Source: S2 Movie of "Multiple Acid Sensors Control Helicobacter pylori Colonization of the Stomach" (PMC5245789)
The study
The authors film live, swimming H. pylori (strain PMSS1) while a microinjection needle releases a tiny, steady flow of a test solution, making a microscopic chemical gradient. They compare wild type with mutants lacking chemoreceptors (TlpA, TlpB, TlpC, TlpD).

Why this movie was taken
Earlier work by others had linked TlpB to acid sensing, so a mutant without it was tested with acid alone. The needle holds 100 mM hydrochloric acid in water, without urea; the culture medium is about pH 6.7. Phase contrast, no fluorescent marker, 32x objective, 37°C, 30 frames per second. Three panels: wild type (WT, top left), ΔcheW (top right, chemotaxis-null control), ΔtlpB (bottom left). Bottom right is a still immunoblot of the chemoreceptors in ΔtlpB and WT, with size markers in kDa. The printed clock runs from -4.0 s to about 9.8 s; time zero is when the needle enters, from the left. No scale bar.

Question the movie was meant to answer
Does the number or swimming of bacteria in the field change once the acid needle is in place, and do the three strains differ?

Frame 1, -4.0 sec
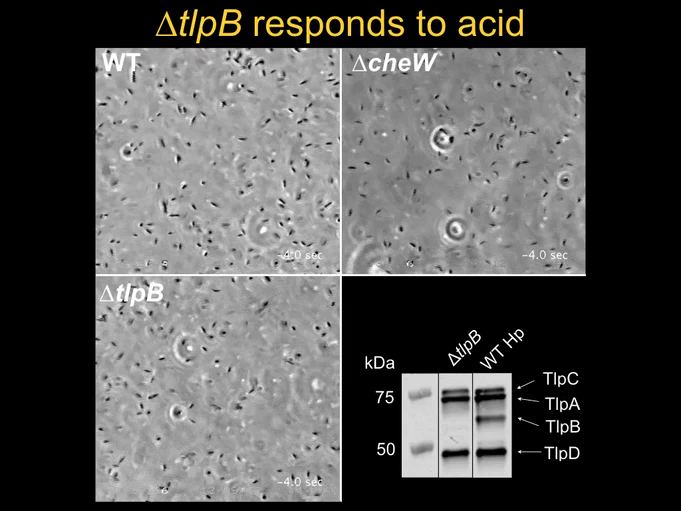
Each dark rod is an *H. pylori* cell, a stomach bacterium driven by a bundle of sheathed polar flagella. From other work, its receptors TlpA, TlpB and TlpC span the inner membrane, while TlpD lacks membrane-spanning segments. They act through the coupling protein CheW on the kinase CheA, which phosphorylates CheY to make the flagellar motors reverse. A cell swimming into worsening conditions reverses more often, so a population can drift away from a repellent. Acid is a plausible repellent because it threatens cytoplasmic pH, and without added urea the cells' urease has little substrate for making neutralising ammonia.

The acid needle will test whether this escape requires TlpB. The blot shows that ΔtlpB lacks only the TlpB band and keeps TlpA, TlpC and TlpD at roughly wild-type strength, so other sensors remain available. ΔcheW cells should swim but cannot link receptors to CheA, so they control for acid damage or flow from the needle.

Four seconds before the needle enters, cells of all three strains are scattered through the medium, with no cleared zone on the needle's side. The ΔcheW field starts sparser, so each strain is best compared with its own baseline. One still cannot show swimming or reversals.

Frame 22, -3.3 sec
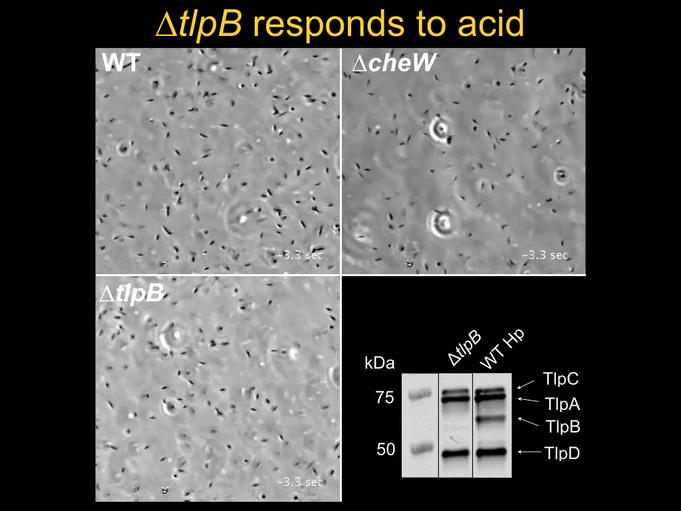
All three strains are swimming freely before any acid is present, powered by their flagellar motors. Within 0.7 s the pattern of rods is rearranged in every panel, with cells pointing in many directions and some slipping in and out of focus as they move through the depth of the medium. Debris in all three fields drifts slowly the same general way, so there is some bulk flow, but the rods change places at typically 30-45 µm/s, which flow alone would not do.

The strains already steer differently. ΔtlpB cells turn back on themselves about once per second, wild-type cells only about once in six seconds. ΔcheW cells swim at least as fast as the others but mostly in long, smooth arcs and circles, because losing CheW cuts receptors off from CheA but leaves the motors running. In other work, ΔcheW is likewise smooth-swimming and ΔtlpB reversal-biased (PMC11237671), as expected if losing TlpB leaves CheA more active. No strain visibly thins out or gathers on one side, as expected with no gradient to sense.

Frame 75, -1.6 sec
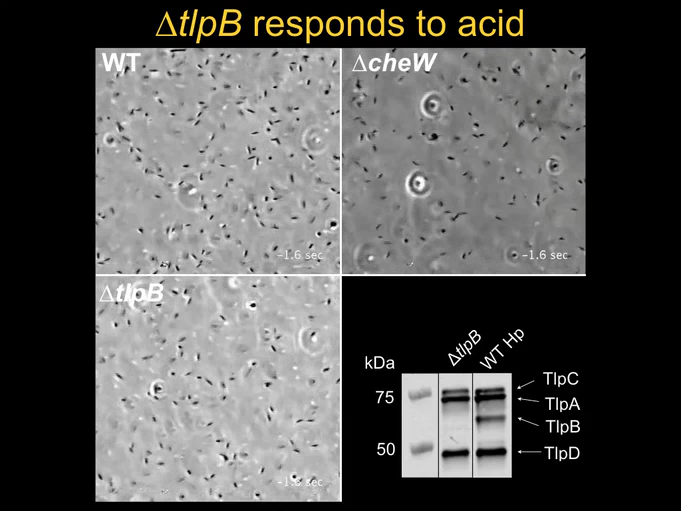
All three strains hold their swimming baseline, with no acid yet to sense. Rods keep trading places and turning over in every field, while cell density stays roughly steady and no side clears. At typically 30-50 µm/s, a cell covers many body lengths in 1.7 s, so this steadiness probably reflects arrivals balancing departures rather than cells staying put.

ΔcheW cells remain the fastest and smoothest: many trace whole arcs or circles, as bacteria do when they swim steadily close to glass (PMC7834020), because too little phosphorylated CheY forms to trigger frequent reversals. ΔtlpB cells keep reversing about once per second and wild-type cells about once in five or six, so each strain has its own baseline against which acid can be judged.

Larger passive particles in all three panels continue drifting partly toward the side where the needle will enter. This flow predates the needle and, if it persists, would carry cells toward the acid, so it could not by itself explain a later clearing on that side. The needle's entry could still alter it, which ΔcheW will help reveal.

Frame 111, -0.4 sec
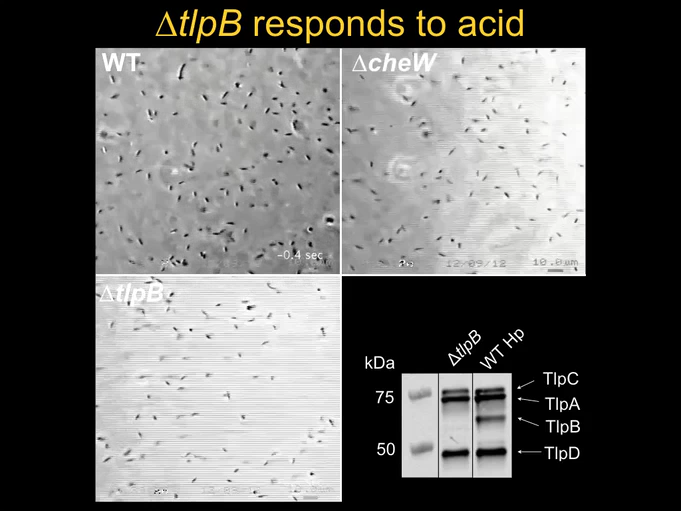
None of the three strains shows an escape response yet. Wild-type and ΔcheW cells keep swimming and exchanging places at roughly baseline density, and no side clears.

ΔtlpB cells look abruptly scarcer, but this is probably not chemotaxis. The drop comes within the last 0.2 s, when the background brightens sharply, hiding faint, out-of-focus cells. The recording's own 10 µm bar, now legible, puts the field at about 160 µm across. At typical *H. pylori* speeds a cell would cover only several micrometres in 0.2 s, too little to empty so much of it. ΔcheW brightens too, despite being unable to signal, so the approaching needle is probably disturbing the light path. Blurred particles in ΔcheW also jump toward the needle's side much more than a sharper one nearby, which suggests an optical shift, though fluid pushed by the needle could contribute.

Acid may be about to arrive, but any strain comparison should wait until the lighting settles.

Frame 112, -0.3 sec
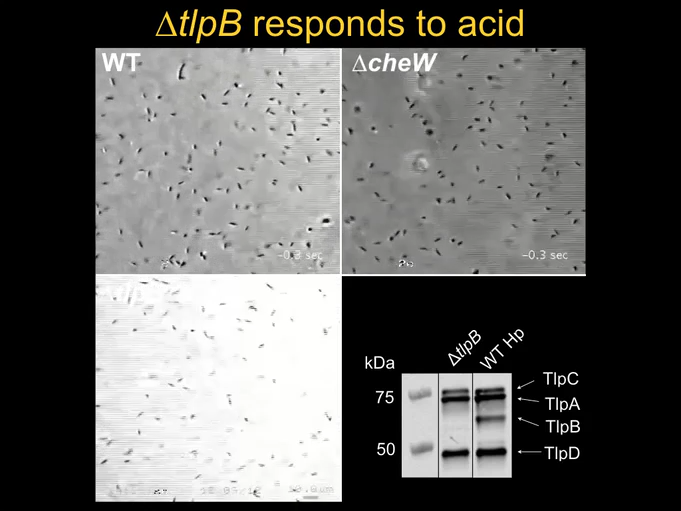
No strain is responding to acid yet; what changed in this 0.1 s is mostly the light. ΔcheW supports this: its background has darkened again, and the rods stand out clearly at about the same density as before the glare. Many can be matched to rods in the previous frame, shifted by no more than a few micrometres, as expected for swimming cells in so short a time.

The two blurred particles in ΔcheW have jumped back by about 10 µm, away from the needle's side, while the sharper one beside them moved only 2-3 µm. This return as the light recovered strengthens the optical explanation over pushed fluid.

Wild-type cells remain spread throughout their field as it brightens in turn. ΔtlpB is now nearly washed out, yet in-focus rods persist on all sides, so its apparent thinning is probably lost contrast. With CheW-less cells showing the same reversible artefact, this cannot be read as receptor-driven escape.

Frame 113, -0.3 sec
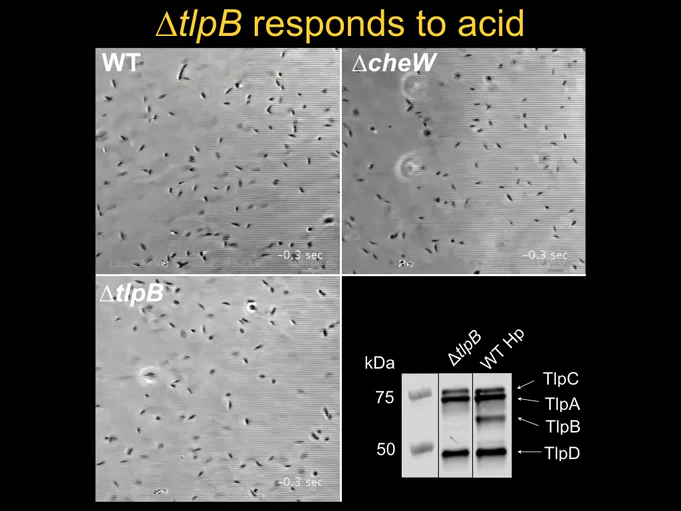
The ΔtlpB population had not fled: as the glare lifts, its cells reappear on all sides, including the needle's side, at close to their earlier density. The clock still reads -0.3 s, so under about 0.1 s has passed, far too little for swimmers to refill the field. Many rods that stayed visible through the glare can be matched here, displaced by only about 1-2 µm. That is compatible with active swimming plus drift, and it settles the apparent thinning as lost contrast.

Wild-type and ΔcheW cells also keep their distributions, with most rods moving only slightly. In ΔcheW, the two blurred particles jump back toward the needle's side by about 7 µm, while the sharper one beside them moves less than 2 µm. This back-and-forth still fits a shifting light path better than steady flow.

All three strains therefore approach acid exposure with populations intact, and no receptor-driven response is visible yet.

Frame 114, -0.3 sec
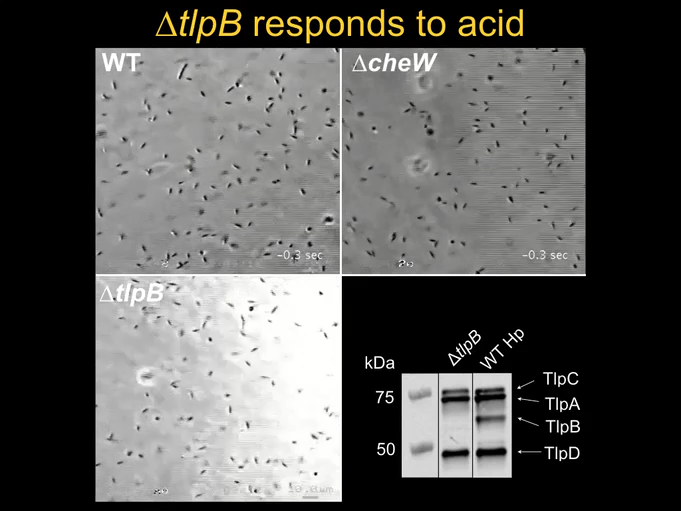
None of the three strains shows an escape response, and the clock has not advanced, so under about 0.1 s has passed. The ΔtlpB cells only seem to thin on the side away from the needle, because glare has returned there and hides the fainter rods. Many in-focus rods persist within the glare and can be matched to the previous frame, displaced mostly by only 1-3 µm, so the population has not moved away.

Wild-type and ΔcheW cells likewise keep nearly the same arrangement. The two blurred particles in ΔcheW shift back by about 5 µm, away from the needle's side, again suggesting an unsettled light path.

In *E. coli*, receptor signals reach the flagellar motors in a few tenths of a second or less, but moving a population takes seconds of biased swimming. Any avoidance by *H. pylori* should therefore probably build up gradually, unlike this flicker.

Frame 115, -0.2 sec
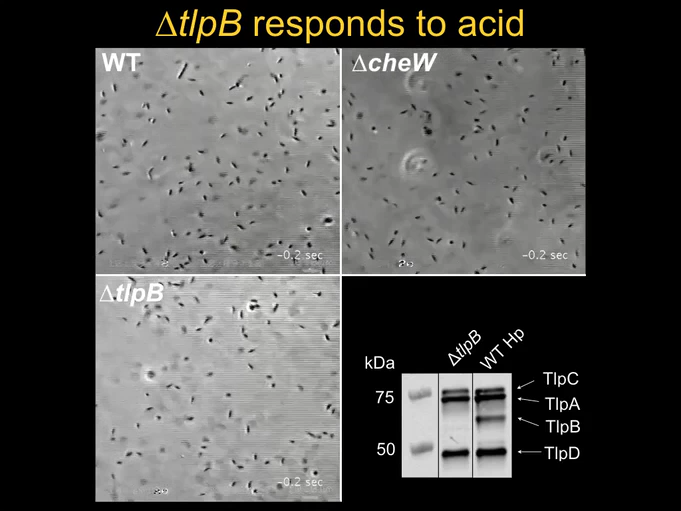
ΔtlpB cells still occupy their whole field, including the side away from the needle, so losing TlpB has not made them leave or gather before acid arrives. As the glare lifts, faint out-of-focus cells reappear there among rods that can be matched to the previous frame. Most of these have moved only about 1-3 µm, which suits roughly 0.1 s of swimming plus drift and confirms that the latest thinning was lost contrast.

Wild-type and ΔcheW cells also keep their arrangement, with no side clearing, so all three strains reach needle entry with their populations spread out.

Once acid is released, free protons could in principle diffuse across a 160 µm field in a second or two, but buffering in the medium would probably slow them and keep the strongest acidification near the tip. A receptor-driven response should therefore probably begin on the needle's side, in wild type and perhaps ΔtlpB but not ΔcheW.

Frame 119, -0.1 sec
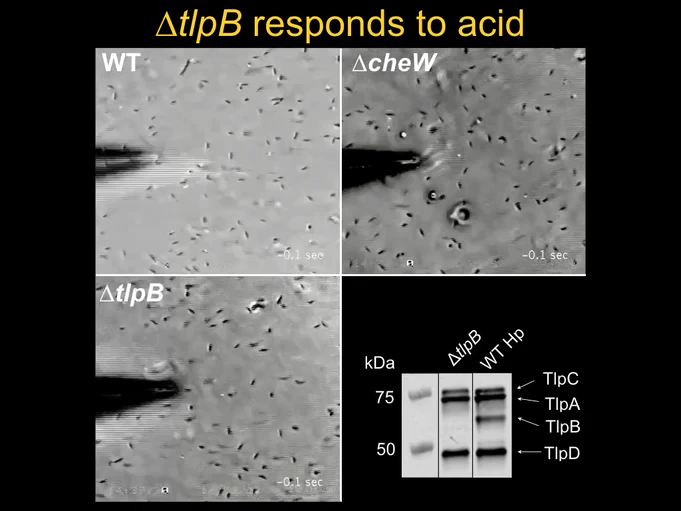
None of the three strains is fleeing yet, although the acid source has now arrived. The needle appears almost at once, so cells have had only a few hundredths of a second near it, too little for swimming to empty a region. Many ΔtlpB rods can be matched across its entry, including one almost touching the tip, with shifts of only about 1-3 µm. Matched wild-type rods are similarly little displaced, and their paler look again reflects brighter light.

ΔcheW cells also carry on without a break: away from the needle, about four rods in five reappear within about 2 µm of where they were. Its large particles seem to lie tens of micrometres from their earlier positions, but because the swimmers did not jump with them, different out-of-focus particles coming into view is a likelier reason than a rush of fluid. ΔcheW cells still surround the tip.

Any acid released now would be steepest there. TlpA, TlpC or TlpD could start signalling in ΔtlpB, but the needle also hides cells behind it, so the fair test is whether the open medium around the tip empties over the coming seconds.

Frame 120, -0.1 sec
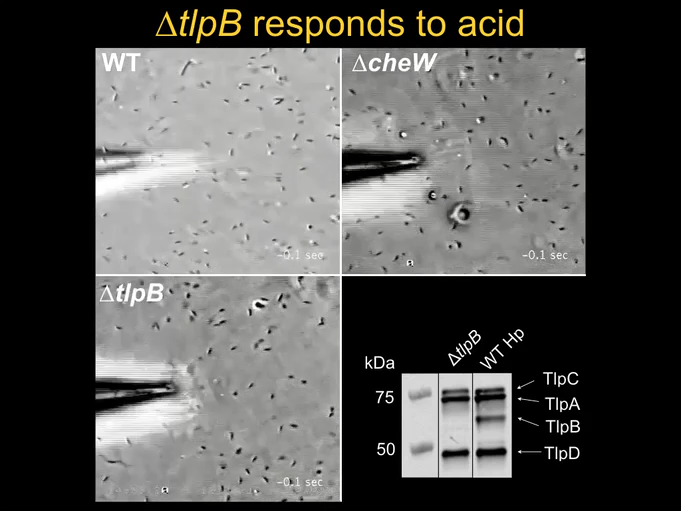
None of the three strains is yet showing avoidance that can be told apart from the optics. The tip-side ΔtlpB rods fade mainly where bright glare spreads around the needle, while many cells just beyond it can be followed individually, displaced by only about 1-4 µm in mixed directions. That suits a brief bout of swimming and shows no shared movement away from the tip. Wild-type cells in the open medium also largely keep their arrangement.

In ΔcheW, the large debris beside the needle barely moves while nearby rods rearrange. Strong outflow is therefore not sweeping that area, and the motion of the rods is probably their own swimming. Some rods on one flank of the ΔcheW needle also drop from view, although this strain cannot couple receptors to CheA; changed light or focus probably explains this. Such losses beside the needle are thus no sign of sensing in ΔtlpB.

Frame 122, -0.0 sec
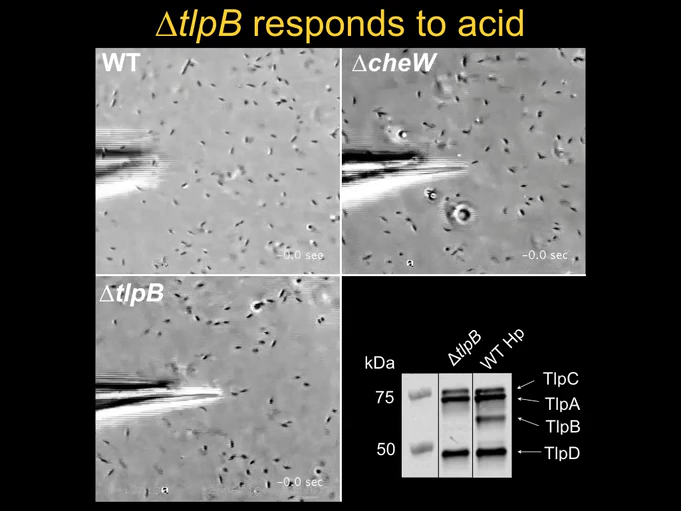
None of the three strains is avoiding the needle yet, and cells remain close to the tip in all of them. ΔtlpB rods lie just ahead of the tip and reappear along the flank where glare had hidden them, so their fading in the last frame was not flight. More ΔcheW rods also show beside their needle as the glare there shrinks, while the large debris nearby hardly moves. Strong outflow is therefore still not carrying cells away.

The needle's image keeps changing reach and brightness, so it is probably still moving and the acid gradient has not settled. Even cells that sense protons at once have had less than 0.1 s to change how often they reverse.

Acid could also act without receptors. *H. pylori* motors run on the proton motive force, and a falling cytoplasmic pH would probably slow them. ΔcheW cells stalling near the tip would suggest such damage, but none can be recognised yet.

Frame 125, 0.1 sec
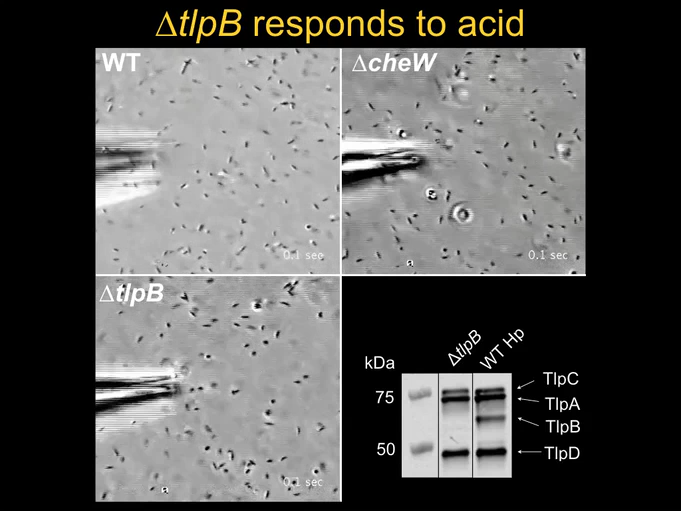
No strain is escaping yet, and cells within reach of the tip are still motile. The ΔtlpB needle appears to draw back, and several rods now lie within about 10-20 µm ahead of it, so this space was not empty. Beside the ΔcheW needle, rods have shifted a few micrometres in differing directions while the large debris stays put. This suggests that their motors still run and that outflow remains weak; acid has not visibly stalled them. Wild-type cells also keep their density around the tip.

Free protons could diffuse tens of micrometres in 0.1 s, so the nearest cells may already be meeting acid, although buffering probably shortens that reach. Even if TlpA, TlpC or TlpD is now signalling in ΔtlpB, each cell has had little time to reverse and swim out. Lasting loss of cells from this near-tip region would be the first useful sign of avoidance.

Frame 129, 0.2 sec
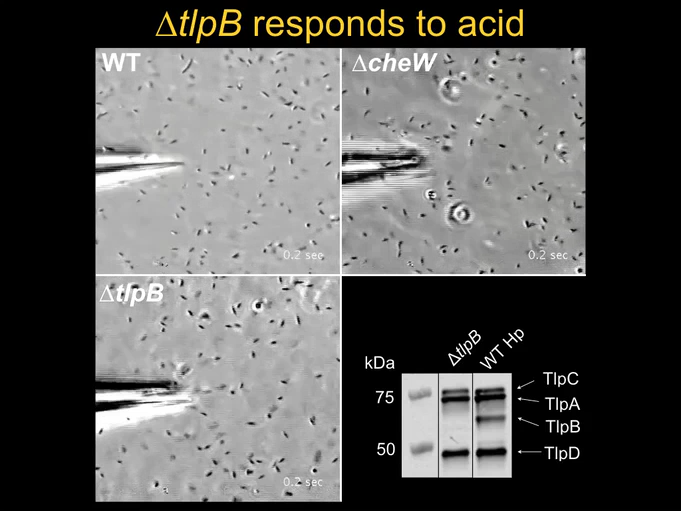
None of the three strains is avoiding the acid yet: about 0.1 s has passed, and cells still swim both towards and away from the source. In ΔtlpB, two neighbouring rods in the open medium ahead of the tip separate, one moving roughly 6-7 µm towards the needle and the other about as far away, while others nearby barely shift. Shared flow would carry neighbours together, so this shows motors driving cells without TlpB, at probably about 50 µm/s.

The rods closest to the ΔtlpB tip look fainter or fewer, but the needle's image reaches forward again over part of that space, and some can still be followed. This small loss is therefore not yet escape.

Wild-type cells remain around their tip, and ΔcheW rods keep rearranging while the large debris near their needle stays nearly still. Acid has thus not visibly stopped either population. At these speeds, a cell that sensed acid would probably need several tenths of a second to leave the near-tip zone.

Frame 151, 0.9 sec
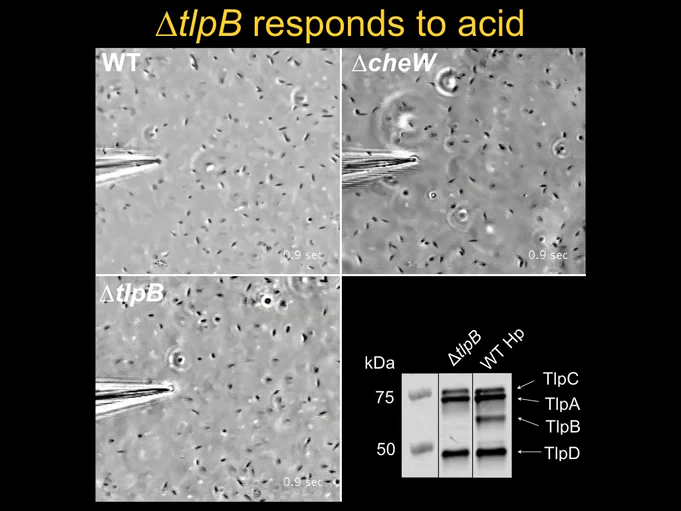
Wild-type and ΔtlpB cells are now reacting to the acid by reversing more often, though neither population has emptied the space around the tip. Over these 0.7 s, wild-type reversals rise from about 0.2 to about 0.7 per second, and ΔtlpB reversals from about 1 to nearly 2 per second, so their paths shorten into kinks and hooks. ΔcheW cells show no such rise and keep swimming in smooth arcs at about 45-50 µm/s. The extra reversals therefore probably come from receptors signalling through CheW to raise phosphorylated CheY, and TlpB is not needed for them.

Reversals alone move no one; they bias the walk only if cells heading inward turn sooner. In ΔtlpB that bias may already be acting: tracked cells gain about 7 µm/s away from the tip in the second half of this interval, and density within 50 µm is roughly 40% below its pre-needle level while the far side has filled slightly. Glare around the needle inflates this loss, and rods still lie within about 15-20 µm of the tip. Wild-type cells show no net outward drift yet, but slow from about 32 to 26 µm/s. In other work, repellent signalling favours clockwise flagellar rotation (PMC11634455), which is the slower swimming mode in *H. pylori* (PMC7834020).

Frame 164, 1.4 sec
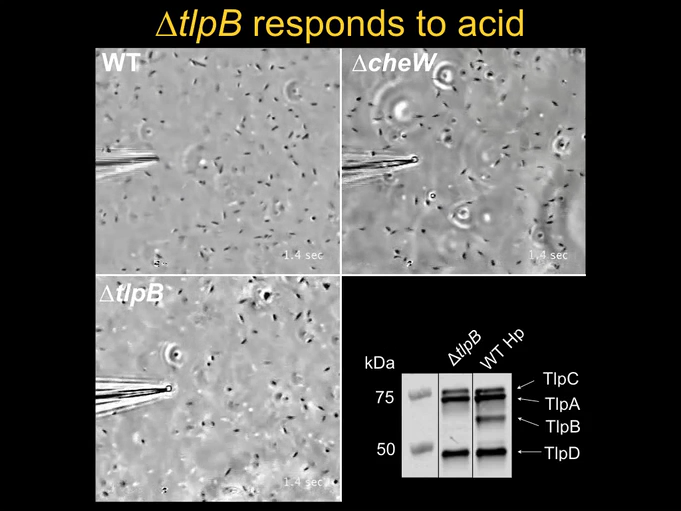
ΔtlpB cells are starting to leave the acid, about 1.4 s after the needle's entry. They still reverse about 1.5-2 times per second, and the walk is now clearly biased: cells tracked over this half second gain about 11 µm/s away from the tip, with no comparable drift in ΔcheW. The flanks beside the needle and the upper side have become thin in dark rods while many remain on the far side. The nearest clear rods lie about 30 µm from the tip, with a few fainter ones closer. Changes in light and focus add to the apparent loss, but not to the direction of travel. TlpA, TlpC or TlpD is therefore probably biasing reversals without TlpB.

Wild-type cells stay sparse around their tip but show no clear further loss. They too reverse more often than before the needle, about once per second, and have slowed to about 20 µm/s, two-thirds of their earlier speed.

ΔcheW cells offer the useful contrast. They keep swimming beside the needle and crossing the medium ahead of it at an unchanged rate, so acid paralysis is not evident there. The large shadow entering on their far side is probably an out-of-focus object, and it makes cells there hard to count.

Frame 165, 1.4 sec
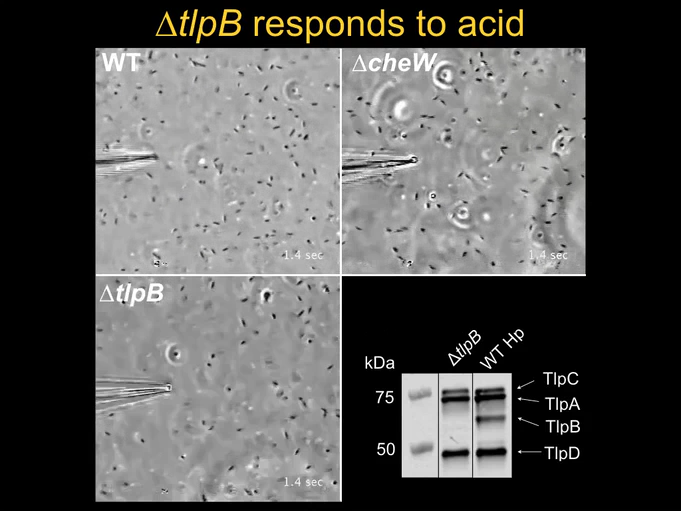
The early clearing of ΔtlpB cells neither grows nor reverses here, as expected because the clock still reads 1.4 s and cells have had under about 0.1 s to swim. The medium on the needle's side stays thin in clear rods even though the background has darkened and evened out. At needle entry, similar lighting changes brought hidden cells back, so glare alone is a less likely explanation now. Some faint out-of-focus cells have dropped from view with the change in light, so counts before and after this moment should not be compared directly. Rods that can be matched have mostly shifted less than 2 µm, with one of a neighbouring pair moving about 3 µm; one such step is too short to show the outward bias.

The nearest clear ΔtlpB rods are still about 30 µm from the tip. ΔcheW rods currently come only about as close, so a gap this size in a sparse field does not by itself prove sensing. Wild-type cells largely keep their arrangement. Avoidance should show as a gap that persists and widens in wild type and ΔtlpB while ΔcheW cells keep crossing.

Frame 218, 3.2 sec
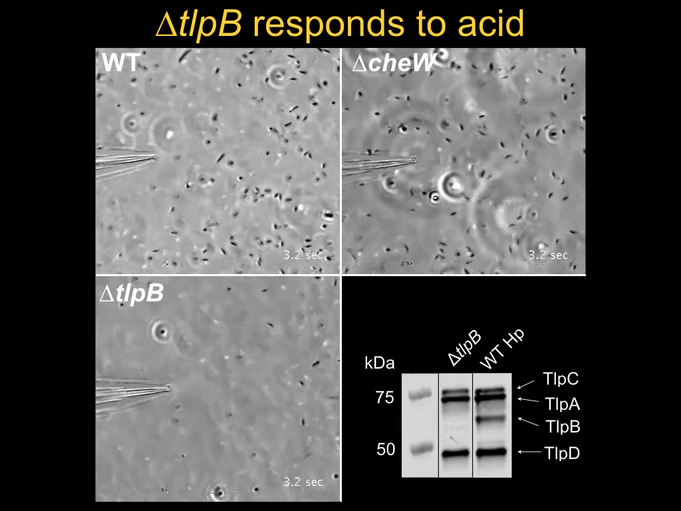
ΔtlpB cells are now clearly leaving the acid, so *H. pylori* can avoid it without TlpB. Over 1.8 s their field thins progressively to about a dozen distinct rods, mostly tens of micrometres from the tip or on the far side. Tracked cells move outward at a net 9-16 µm/s up to about 2.6 s, well below their swimming speed of about 40 µm/s, which is what a walk biased by reversals should give. A large shadow crossed the field meanwhile, but the loss outlasts it, and some cells may also leave up or down out of focus. Paralysed cells should mostly have stayed in view, and the ringed particle drifts toward the needle's side, so flow is not pushing cells outward.

ΔcheW cells keep swimming all around their needle at about 45 µm/s, some coming within about 25 µm, so acid alone does not empty a field without receptor signalling. Wild-type cells have become sparse beside the needle but stay numerous farther away, probably an earlier stage of the same avoidance. They have also slowed to about 20 µm/s, most strongly within 50 µm of the tip. That may reflect the slower clockwise swimming mode, swimming steeply up or down, or acid weakening the motors. TlpA, TlpC or TlpD probably drives the ΔtlpB response through CheW; this movie cannot say which.

